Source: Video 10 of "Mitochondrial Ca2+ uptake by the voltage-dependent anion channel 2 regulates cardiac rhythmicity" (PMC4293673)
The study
The authors use zebrafish tremblor (tre) mutants, which lack a working heart-specific sodium-calcium exchanger (NCX1h) and so have a defect in removing calcium from heart muscle cells. They test how chemicals and mitochondrial calcium-transport proteins, including the outer-membrane channel VDAC2, affect the heartbeat.

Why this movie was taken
It belongs to a set of four (Videos 8-11) comparing hearts of wild-type and tremblor embryos, with and without injection of VDAC2 mRNA at the one-cell stage. This one is the tremblor embryo for which no injection is mentioned, at 1 day post-fertilisation (dpf). It is a single view of the heart region in a living embryo, apparently in transmitted light; no fluorescent marker is mentioned. The caption does not say where in the frame the heart lies. 340 frames; frame interval and scale are not given for this movie, and no clock or scale bar is visible in the frames supplied.

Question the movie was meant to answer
Does the heart of this embryo move, and if so where, how regularly, and how do movements in different parts relate in time?

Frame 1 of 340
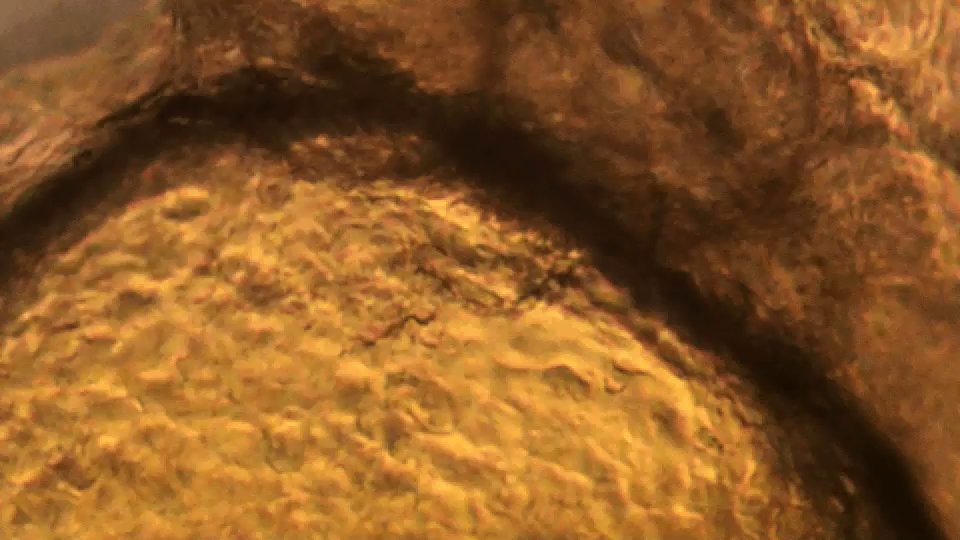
At about one day, the zebrafish heart is a simple tube of cardiomyocytes around an endocardial lining, lying over the yolk beneath the head. In a wild-type embryo, each action potential admits calcium through L-type channels, internal stores can add more, and the rise makes the myofilaments shorten. Gap junctions pass excitation from the venous to the arterial end, so contraction sweeps along the tube as a wave. Between beats the cells must clear calcium, partly into stores and partly out through NCX1h, which exchanges it for sodium.

This tremblor embryo lacks working NCX1h, so its cardiomyocytes probably retain calcium and may fire locally and out of step; in other work, tremblor hearts fibrillate. VDAC2 could help by passing calcium into mitochondria, but no injection is mentioned here, so this embryo shows the unrescued defect.

The granular, light-transmitting yolk fills the foreground, and denser embryonic tissue, probably the head, lies beyond its dark, curved margin. The heart wall cannot be outlined with confidence; the creased tissue along the yolk's edge, where the supplied close-up marks movement, is a candidate. One frame cannot separate a contracted wall from a relaxed one, so rhythm and coordination remain open.

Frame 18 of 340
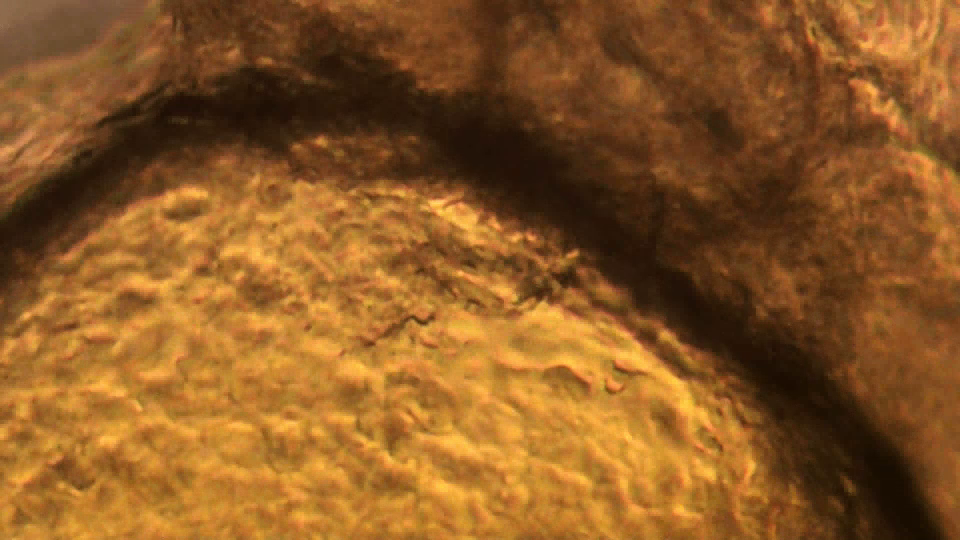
The tissue along the yolk's edge is already active, in two places: the creased patch, and a thin strip of tissue that runs from it along the dark margin toward the crest of the yolk. The strip makes small out-and-back twitches, near frame 7 in its part toward the crest and near frame 10 in its part toward the patch. The folds and the end of the patch beside the dark margin also shift. These changes are about three to five times larger than those of the neighbouring yolk, which stays still, so neither noise nor whole-embryo drift explains them. No wave of contraction crosses both places.

If this tissue is heart wall, small groups of cardiomyocytes are probably shortening without recruiting the rest of the tube. That would fit calcium lingering in cells without NCX1h: residual calcium can trigger local release and leave neighbouring cells out of phase, so their forces do not add up to a beat.

Passive tugging by heart out of view remains possible, and so few twitches cannot show a rhythm.

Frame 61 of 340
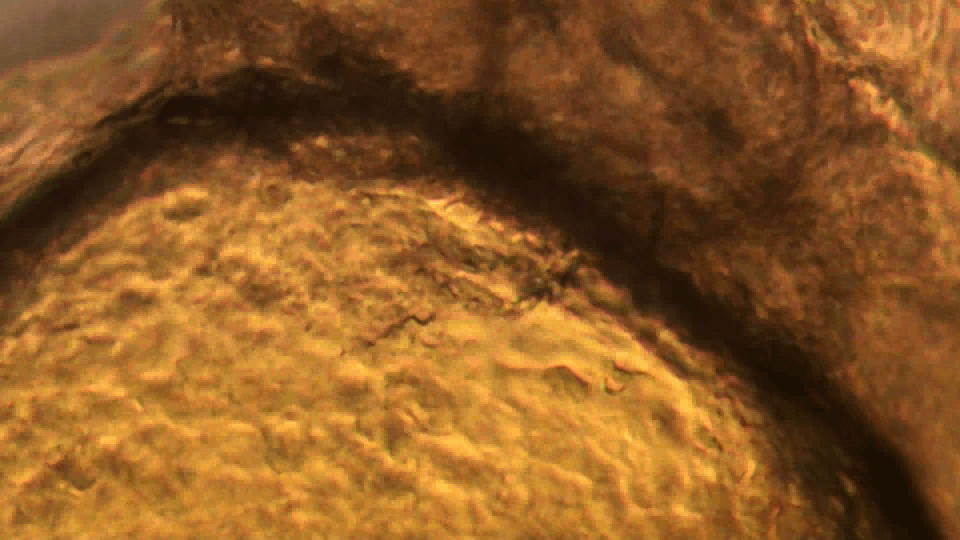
The strip near the yolk's crest twitches, and the folds of the creased patch then make a separate, slower movement. The strip changes shape from about frame 31, peaks at 36-37 and is back by about 41. The upper and lower folds change from about frame 38, hold their altered shape near 45-48 and recover by about 55; a smaller strip twitch comes near frame 52. The wavy crease below and the yolk granules stay in place, and nothing sweeps through the whole region.

Both tissues therefore go out and come back, as a contraction and relaxation would. If they are cardiomyocytes, different groups are probably firing at different times. Without NCX1h they must rely on store pumps, the plasma-membrane calcium pump and mitochondria to clear calcium; slow clearance could leave neighbours unready, so excitation dies out. The folds may have been excited from the strip, but one sequence cannot show that. No calcium is imaged, and passive tugging remains possible.

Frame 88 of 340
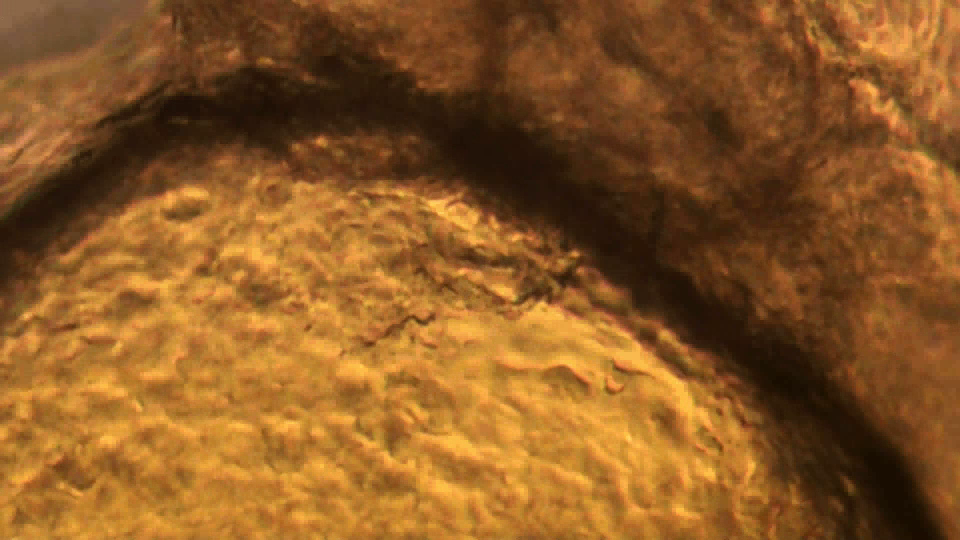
The creased patch makes a small excursion and then a larger one, with strip twitches between them. Its folds shift briefly near frame 66 and settle by about 76. The strip twitches toward the crest near frame 73 and, closer to the patch, near frame 78. From about frame 80 the patch's upper dark fold sharpens and swings flatter and a light slit opens beneath it, reaching its fullest extent near frame 87. The end of the patch beside the dark margin hardly changes, and the wavy crease and yolk granules hold still, so neither drift nor a whole-body twitch explains it.

If this is heart wall, cardiomyocytes in the strip, then those in the folds, have probably shortened in turn, without reaching the patch's far end. That order could be slow, failing conduction, or two groups firing independently. Calcium retained without NCX1h could do either, by setting off local releases or by leaving neighbours poorly excitable; no calcium is imaged to test this. Pulling by hidden heart tissue remains possible.

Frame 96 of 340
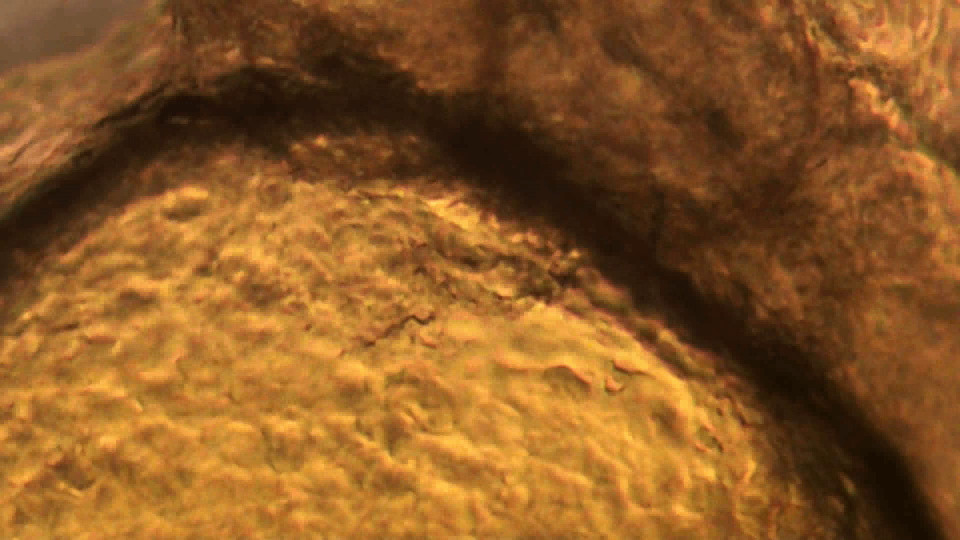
The middle of the creased patch reverses its deformation while the end beside the dark margin starts its own, so the two parts are out of step. The upper fold leaves its frame 87 shape and has largely recovered by about frame 94, while the lower fold returns more slowly; together with its onset near frame 80 this is an out-and-back movement of about 14 frames. From about frame 92 the end loses its oblique crease, and by frames 95-96 its dark tissue is changing fast and the light slit beside it is filling in. The wavy crease and yolk surface hold still.

If this is heart wall, one group of cardiomyocytes has probably contracted and relaxed, while the next is only now activating. Relaxation would mean that calcium still leaves the myofilaments without NCX1h, probably through store pumps, the plasma-membrane pump and mitochondria, so clearance is impaired rather than abolished. Which phase is shortening cannot be told from shape alone, and a pull from hidden heart could still contribute.

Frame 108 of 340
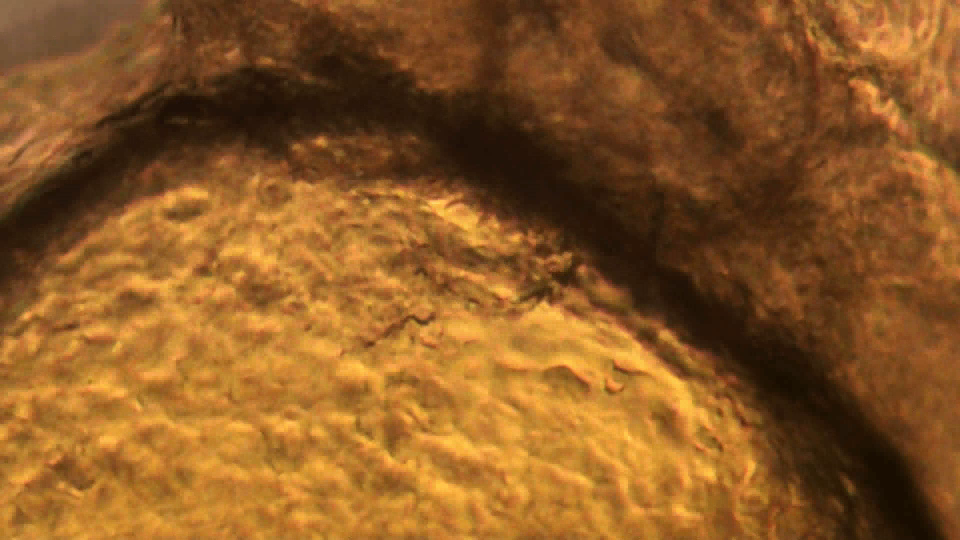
The end of the creased patch completes an out-and-back movement of its own. The change that began near frame 92 is fullest at about frames 97-102, when dark tissue is massed low beside the yolk; it then reverses, and by frames 106-108 the end forms a compact, oblique crease while the upper fold fades. Meanwhile the strip near the crest twitches near frame 99, and its part closer to the patch near frame 105. The wavy crease and yolk granules stay put.

If this is heart wall, at least three groups of cardiomyocytes, in the strip, the folds and the end, have now gone through separate cycles within some 30 frames. Shortening one part while another relaxes dissipates force instead of pumping. Without NCX1h, uneven calcium clearance could leave neighbouring cells ready to fire at different moments. This makes the rare, isolated shift a poor description and favours out-of-phase local activity. A single tug from hidden heart would be expected to move these parts together, so it now explains less.

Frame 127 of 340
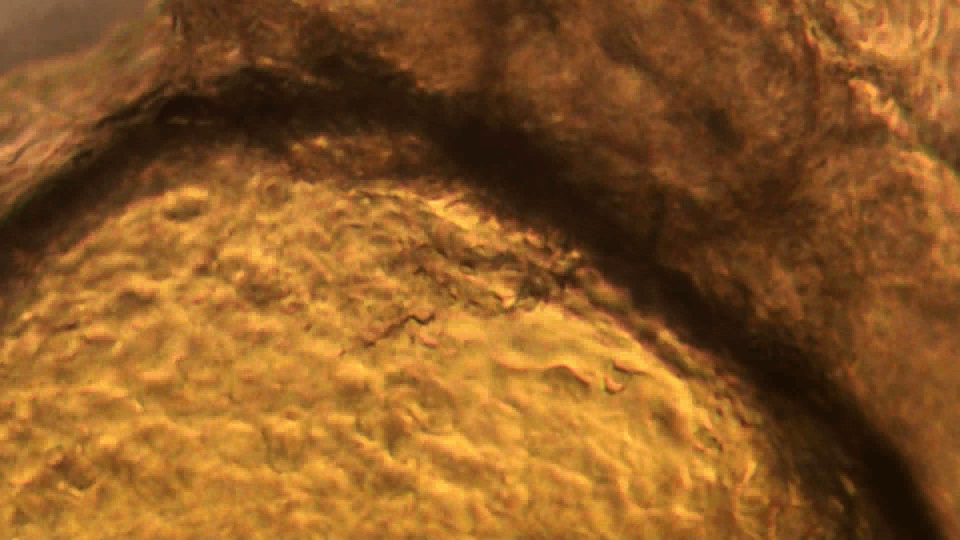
The end of the creased patch does not simply relax from its frame 108 shape; it keeps changing while the strip near the yolk's crest twitches on its own. The oblique crease holds until about frame 114, thickens into a compact dark clump by frame 117, then spreads into a broader, softer patch by frames 121-127. The fold running toward the middle darkens again over those later frames. The strip makes brief excursions near frame 112 toward the crest and near frame 121 closer to the patch. The wavy crease and yolk surface stay still.

If this is heart wall, neighbouring groups of cardiomyocytes are probably shortening in shifting combinations, so the wall changes shape without one shared contraction. Darkening toward the middle could mean that excitation reaches a few neighbours and then dies out, perhaps because cells without NCX1h are still loaded with calcium and poorly excitable. A tilt of the fold out of focus, or pulling by hidden heart, could look the same there. Still no regular beat can be read.

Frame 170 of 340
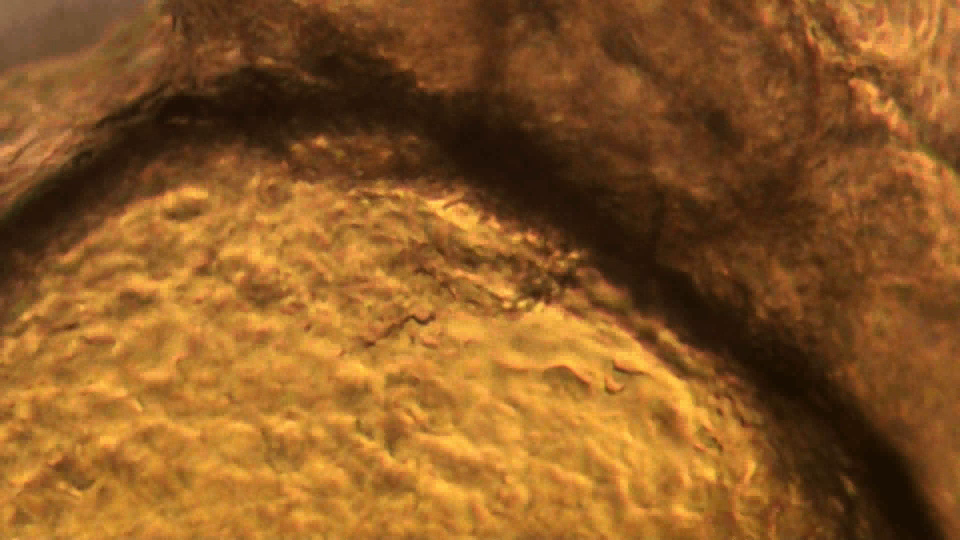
The whole creased patch makes a strong out-and-back movement near frame 155, the main event of this interval. It changes little until about frame 147. The strip near the crest then twitches, peaking at about frame 150-151 and relaxing by 154. The folds and end deform together from about frame 149, peak near frames 155-156 and have largely returned by about 163. The deformed shape resembles that of frame 100. The strip twitches again near frame 164, but only a slight change follows in the folds. The wavy crease and yolk granules hold still.

If this is heart wall, a larger group of cardiomyocytes has probably contracted and relaxed almost together, so gap-junction coupling still works over some distance. The strip led this time, as a propagating contraction would, yet its next twitch failed to recruit the patch. Cells without NCX1h may still be loaded with calcium and unready so soon after firing. Chance timing could also produce one match and one failure, and neither calcium nor voltage is measured.

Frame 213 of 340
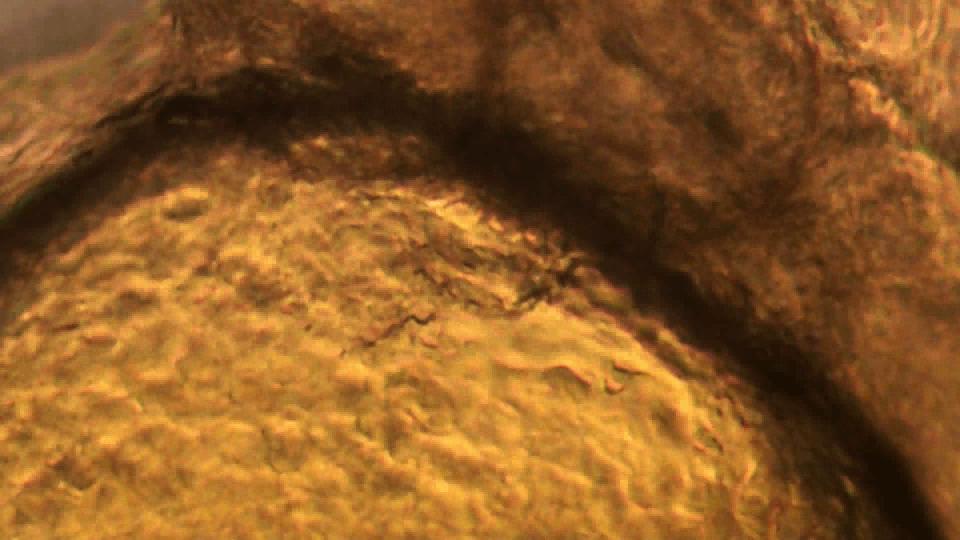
The parts of the moving tissue are active at different times again: the end of the creased patch swings repeatedly while its middle first rests and then moves. The end draws into an oblique crease near frames 176-184, broadens and changes again near 190-199, and by frame 213 is a compact oblique crease once more. The folds stay close to a resting shape from about frame 178 to 197, then deform and recover between about 199 and 211. The strip near the crest twitches near frames 177, 186 and 206. The wavy crease and yolk granules hold still.

If this is heart wall, each small group of cardiomyocytes is probably shortening and relaxing on its own schedule. The folds' return to a resting shape suggests that their cells can still lower calcium enough to relax, presumably through store pumps and other routes that spare NCX1h. Successive movements of the same part are unevenly spaced, which argues against a regular local beat. Passive tugging by hidden heart would not readily give each part its own timing.

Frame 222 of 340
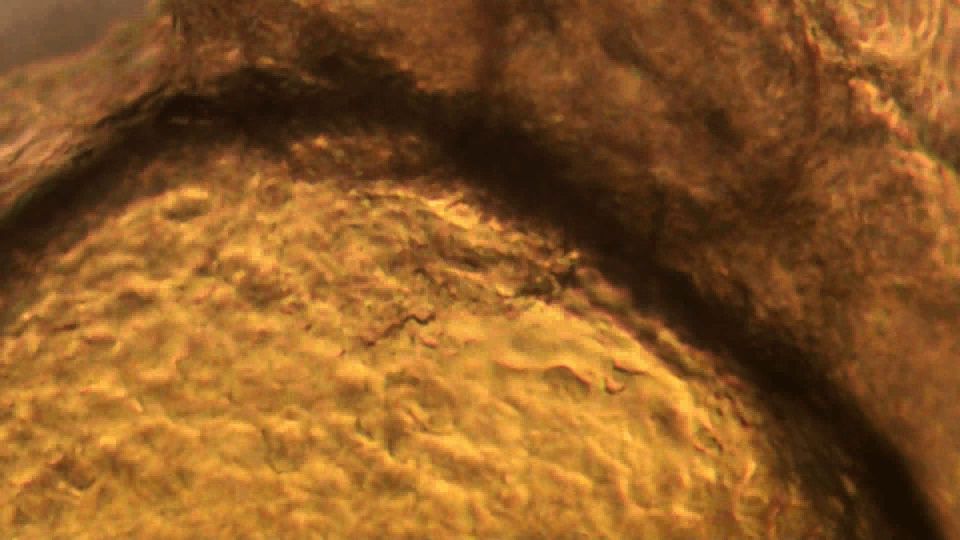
The creased patch changes shape as a whole again, shortly after a twitch of the strip near the crest. The strip peaks near frame 215. The patch holds nearly still until about frame 218, then within a few frames the oblique crease at its end breaks into a broader, softer patch, the folds toward the middle blur along their lower side and the upper fold becomes a longer dark streak. By frame 222 its shape closely resembles those of frames 100 and 155. The wavy crease and yolk granules stay put.

If this is heart wall, a group of cardiomyocytes spanning the patch has probably activated nearly together. The same joint shape for a third time suggests a fixed group of coupled cells, recruited only on some occasions; the gaps of roughly 55 and 70 frames are uneven. Gap-junction coupling may thus work over short distances, with excitation failing elsewhere where calcium retained without NCX1h leaves cells unready. The strip's lead fits conduction but could be chance. A tug from hidden heart would also move both parts at once.

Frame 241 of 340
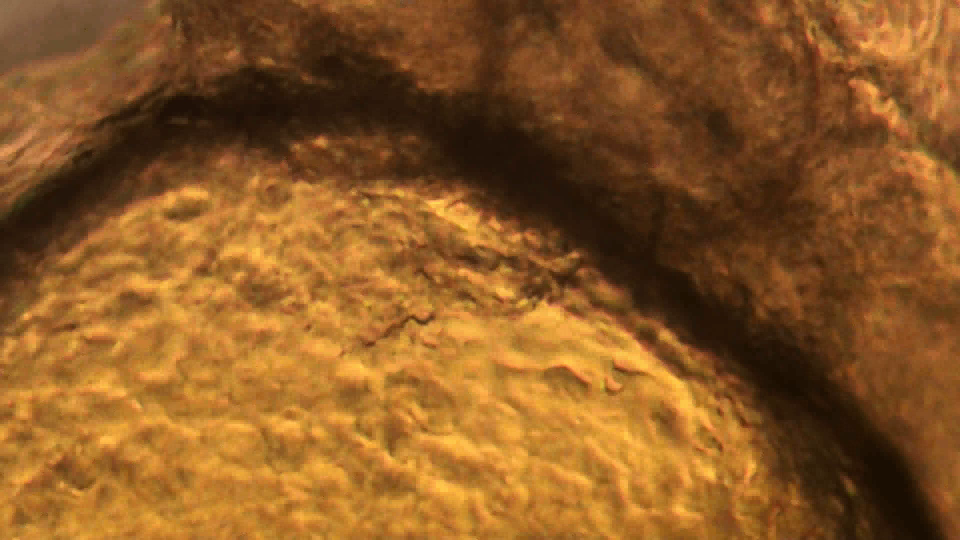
The two parts of the creased patch fall out of step as they recover, and then the middle moves alone. The shared shape of frame 222 is fullest near frame 224. The end loosens from about frame 226 and gathers into a darker clump by frame 231, while the folds toward the middle stay altered until about frame 236. The folds then deform again briefly, peaking at frame 241 as the lower one breaks up and the upper one darkens; the end remains a rounded clump and changes little. The wavy crease and yolk granules hold still, and no wave crosses the region.

If this is heart wall, cardiomyocytes that activated together are probably relaxing at different rates, and those of the middle fire again without recruiting the end. That is expected if calcium clearance without NCX1h leaves cells recovering unevenly, so that a new excitation finds some ready and others not. A single tug from hidden heart explains this poorly, though uneven passive folding is not excluded. Calcium is not imaged.

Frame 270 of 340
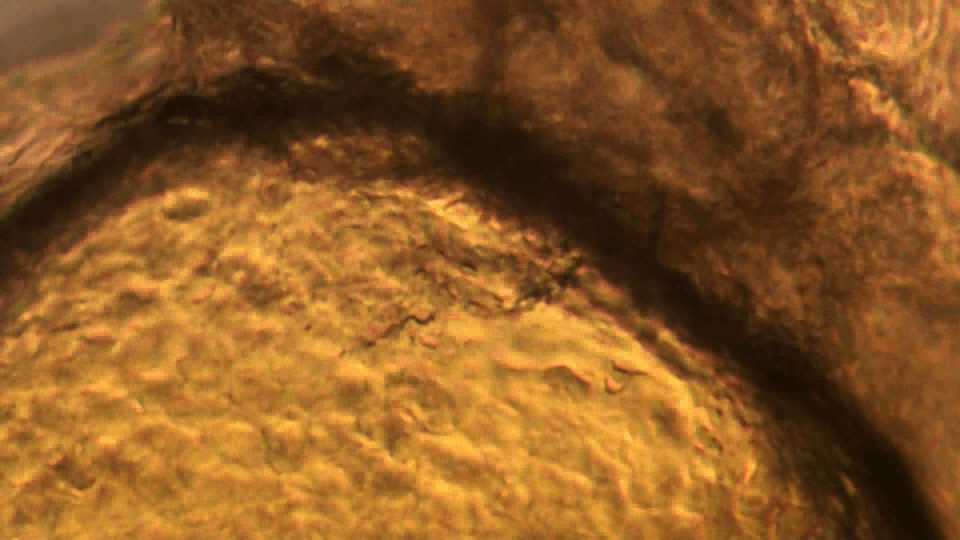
The middle of the creased patch relaxes and twitches once more, while the end beside the dark margin stays gathered and comparatively quiet. The folds leave their frame 241 shape by about frame 246, deform again with a peak near frame 254, and settle by about 261. The strip near the crest twitches at about frames 252-253, just before that second fold twitch, and its part closer to the patch twitches again near frame 264 with little fold response. By frame 270 the strip's far part is moving strongly. The wavy crease and yolk surface hold still.

If this is heart wall, the same cardiomyocytes in the folds have probably contracted twice within about 13 frames, each time relaxing quickly and without recruiting the end. Relaxation that fast means that routes other than NCX1h can still lower calcium enough for these cells to recover. The strip twitch that goes unanswered suggests weak or intermittent coupling, with neighbours sometimes unready. Independent firing in two groups would look the same at this resolution.

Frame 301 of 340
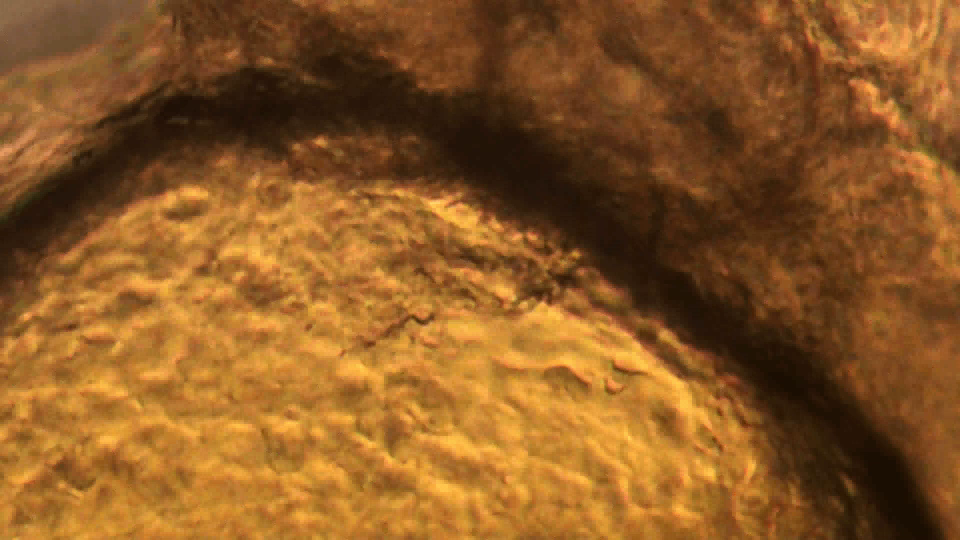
The strip near the yolk's crest makes its strongest twitch, and the folds of the creased patch move only later. The strip's far part deforms and recovers between about frames 269 and 278, peaking at 273, and its part closer to the patch follows near frame 276. The folds respond slightly and are close to rest by about frames 280-290. The near part of the strip then twitches alone, peaking near frame 295, and the folds deform from about frame 296: by frame 301 the upper fold is a long dark streak and the lower one is broken. The end stays gathered, and the wavy crease and yolk granules hold still.

The fold shape at frame 301 resembles those of frames 241 and 254, but not the joint movement of frame 222. If this is heart wall, one small group of cardiomyocytes is probably being reactivated at uneven intervals, still able to relax without NCX1h. The strip's strongest twitch barely reached the folds, while a later one preceded their movement, as intermittent conduction, or chance, would allow.

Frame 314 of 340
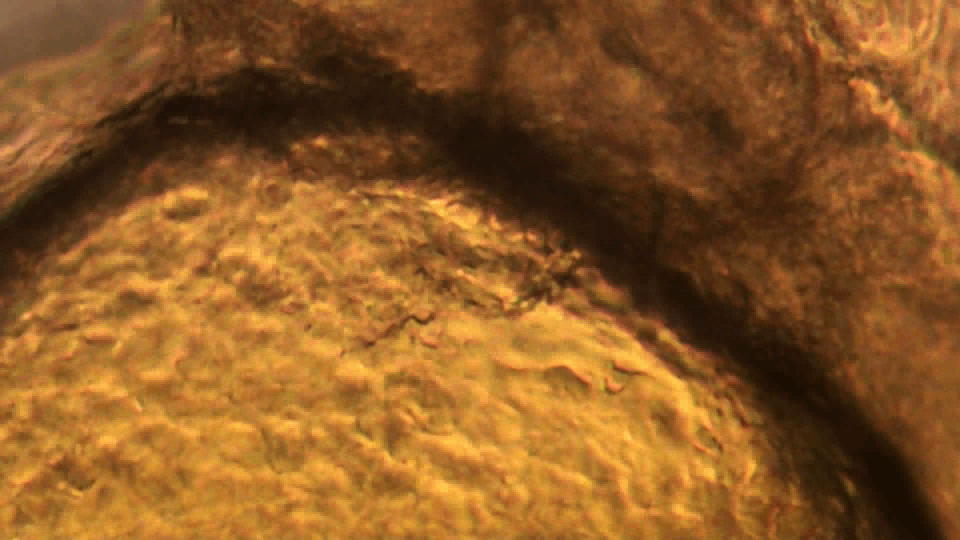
The middle of the creased patch relaxes from its frame 301 shape, and the strip near the crest then twitches without it. By about frames 305-307 the long upper streak breaks up and the lower fold is again a clearer, beaded line. The strip's far part deforms near frame 310 and its part closer to the patch near frame 314. The end beside the dark margin is nearly still until about frame 310, then narrows slightly toward an oblique crease. The wavy crease and yolk granules hold still.

If this is heart wall, the cardiomyocytes of the folds have completed a contraction and relaxation of about ten frames while another group, in the strip, activates in turn. The strip's far part leading its near part by a few frames fits short-range conduction toward the patch; no comparable fold twitch follows within this interval. Cells that have just fired may be refractory, and slow calcium recovery without NCX1h could lengthen that state. Calcium is not imaged, so this remains a guess.

